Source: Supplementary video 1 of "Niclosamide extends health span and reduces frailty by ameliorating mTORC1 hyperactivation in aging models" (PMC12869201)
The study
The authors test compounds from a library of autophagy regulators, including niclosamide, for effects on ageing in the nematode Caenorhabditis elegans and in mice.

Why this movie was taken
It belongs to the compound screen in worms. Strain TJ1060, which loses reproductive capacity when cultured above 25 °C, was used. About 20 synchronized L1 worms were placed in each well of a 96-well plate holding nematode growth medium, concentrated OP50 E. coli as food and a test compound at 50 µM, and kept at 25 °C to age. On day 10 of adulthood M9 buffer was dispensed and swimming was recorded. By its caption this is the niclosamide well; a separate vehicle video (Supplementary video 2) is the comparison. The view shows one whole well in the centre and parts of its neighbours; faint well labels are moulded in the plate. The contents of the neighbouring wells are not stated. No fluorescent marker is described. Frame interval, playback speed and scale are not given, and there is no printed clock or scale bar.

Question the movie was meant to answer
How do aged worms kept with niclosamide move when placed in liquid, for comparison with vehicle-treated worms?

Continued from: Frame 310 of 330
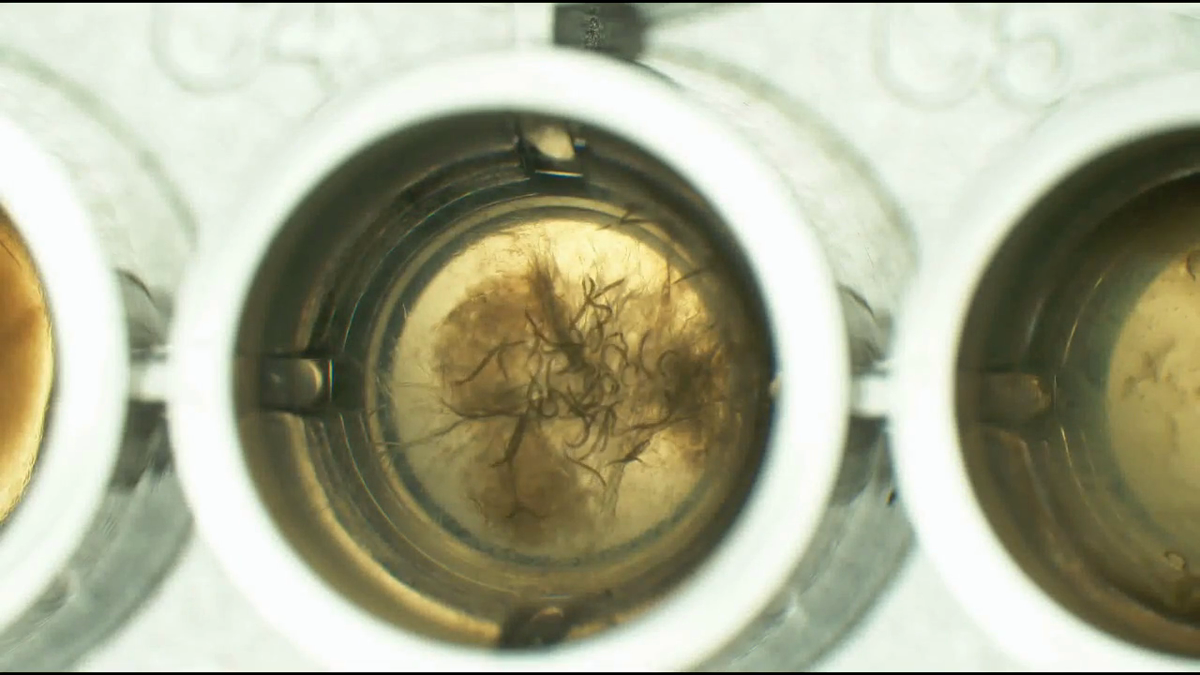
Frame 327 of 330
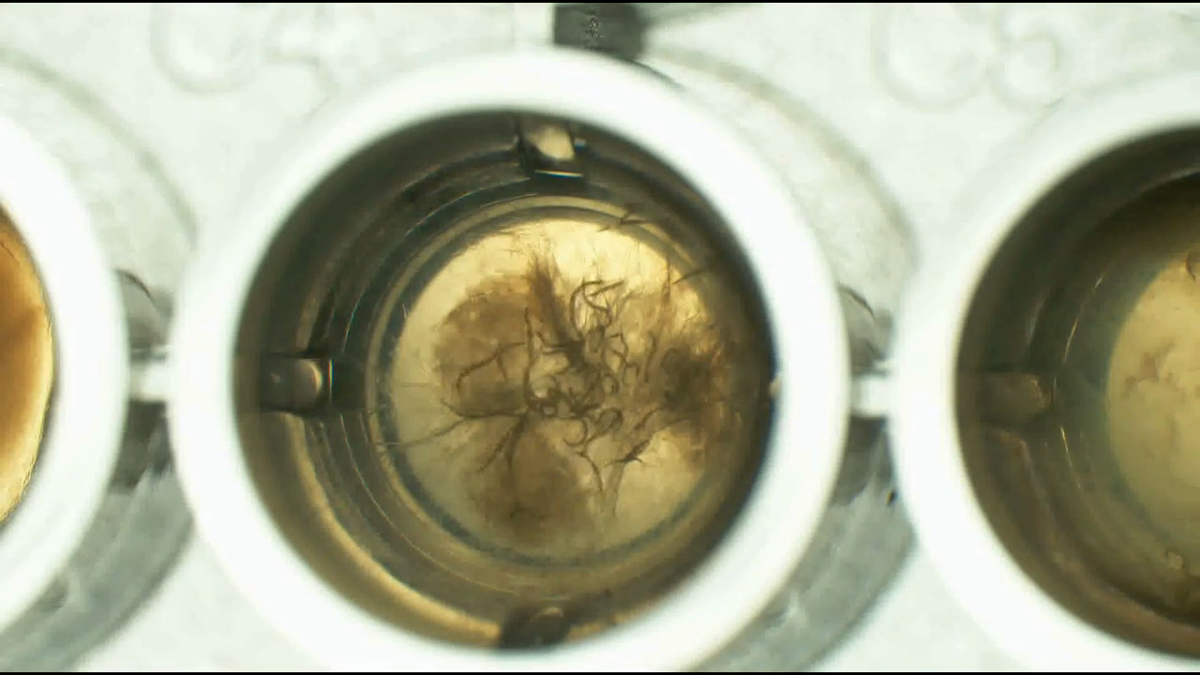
The aged worms are still starting new bends as the recording nears its end, so activity has not run down over the filmed period. Below the tangle's left side, the apparent single limb again separates into two curved bodies within about nine frames. The outer one bows well clear of its partner, then straightens while the gap stays open. With so much of it free, its own muscle is the likelier cause, although its base still touches the other worm.

The left-margin worm turns its outer end sharply upward into an S, then relaxes back to a slant, so its recent weak bend was not a lasting loss of strength. In the upper cluster, crossing bodies round into nested hoops, as expected if muscle shortens along one side of each. The flank worm hooks again, now partly within the dark patch beside it. The slender worm over the lower food patch holds its arch longer than before, then partly unrolls, which again suggests pauses within its cycle. These worms retain working motor circuits and muscle, but only the vehicle comparison can show whether niclosamide helped.

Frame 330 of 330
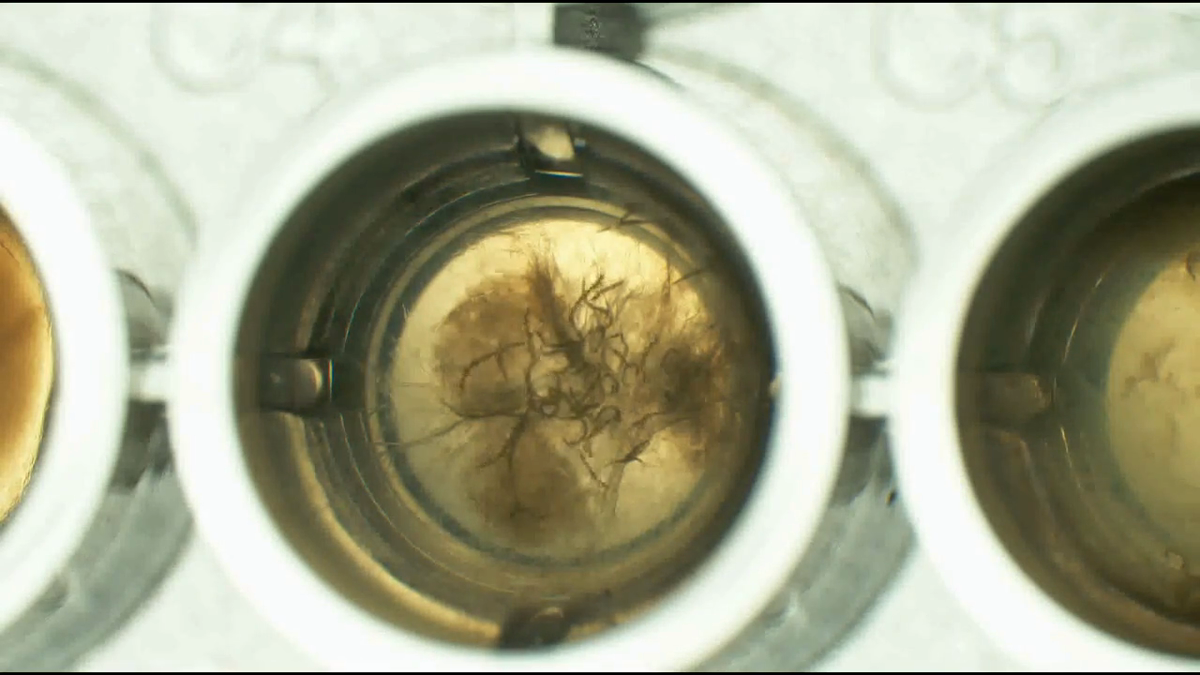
The aged worms are still moving between bend and release when the recording stops, so their motor circuits and muscle have kept working throughout. The slender worm over the lower food patch finishes unrolling from its arch into a nearly straight slant. This completes the relaxation begun earlier, but the movie ends before the opposite muscles visibly take over. In the upper cluster, the nested hoops open into forked, more extended bodies within three frames, as expected if contraction on one side is released, though neighbours may be pulling.

Below the tangle's left side, the outer worm of the pair, straight a moment ago, curves near its free end while the gap stays open. Because that end is clear of its partner, its own muscle is a likelier cause than pushing. The left-margin worm turns from its slant into a shallow arch, so the animals remain out of step. Together this shows sustained but uneven swimming at day 10; whether niclosamide preserved it depends on counts against vehicle.

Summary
A swimming worm bends when motor neurons excite body-wall muscle on one side while the opposite side relaxes, and then the sides swap. In these day-10 adults that machinery still works. Worms in the central tangle reshape by frame 11, when a ring-shaped worm also uncurls, and bend repeatedly by frame 30. A slender worm over the lower food patch, if it is one animal, swings from arch to sag and back throughout, with an S-shaped intermediate near frame 57 suggesting that bends travel along the body. Its cycles often take about 21 to 26 frames, broken by held postures around frames 138, 249 and 320. A second slender worm on the flank opposite the left-margin worm, mostly free of the tangle, hooks and reverses about every 21 to 25 frames from frame 227 on. Others hardly move: a worm hooked beside the tangle at first only bows and straightens slowly, and a small hooked body on the flank keeps its posture throughout. Bending continues to frame 330 without visible decline. The worms travel little; swimming propels *C. elegans* poorly in open liquid (PMC2430527), and the tangle or food probably restrains them too. The food patches stay in place throughout, so flow is an unlikely cause.

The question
The movie answers this partly. Several aged worms in the niclosamide well bend deeply and repeatedly, mostly in place, out of step and with pauses. Frames 91, 104, 113, 183, 195, 240 and 276 show this best, and frames 327 to 330 show that activity lasts to the end. Activity is uneven, and crossing bodies prevent a reliable count of how many of the roughly 20 worms swim. Each image is held for about two frames and no time scale is given, so bend rate cannot be given in real units.

In the vehicle video some worms also bend and reverse, but change looks slower per frame: the freest worm returns to the same bend about every 35 to 50 frames, and several bodies never move. Over 32 frames, dark bodies keep about 64% overlap there against 41% here. This is the direction expected if niclosamide preserved movement. It is only one well each, with unstated frame rates and different food and contrast, so it needs bend counts scored blind across replicate wells.

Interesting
First, active worms remain clustered throughout. They also cluster in the vehicle well, so the drug is not needed for it. They may be aggregating, or held by sticky food or by each other. Gently dispersing them, or washing them into clean buffer, would show whether they regroup and whether free worms bend faster.

Second, regular bending alternates with pauses in some worms but hardly in the flank worm. This could reflect slower motor-circuit switching with age, muscle fatigue or mechanical restraint. Normal swimming quiescence is less likely for such short holds, because wild-type quiescent bouts last minutes (PMC2834598), unless the video is greatly speeded up. I am moderately sure pauses occur, less sure of their cause. Filming single worms at a known frame rate, with calcium imaging of motor neurons and muscle, would separate a silent circuit from muscle that fails to respond.

Third, substantial cloudy patches, probably OP50, remain beside these worms, whereas the vehicle well looks much clearer. Reduced feeding could itself affect ageing through dietary restriction, but leftover food may simply reflect the dose supplied or the number of worms. This is a guess from one well each. Pharyngeal pumping, bacterial uptake and bacterial density should be measured with and without niclosamide, and the movement test repeated with killed bacteria.

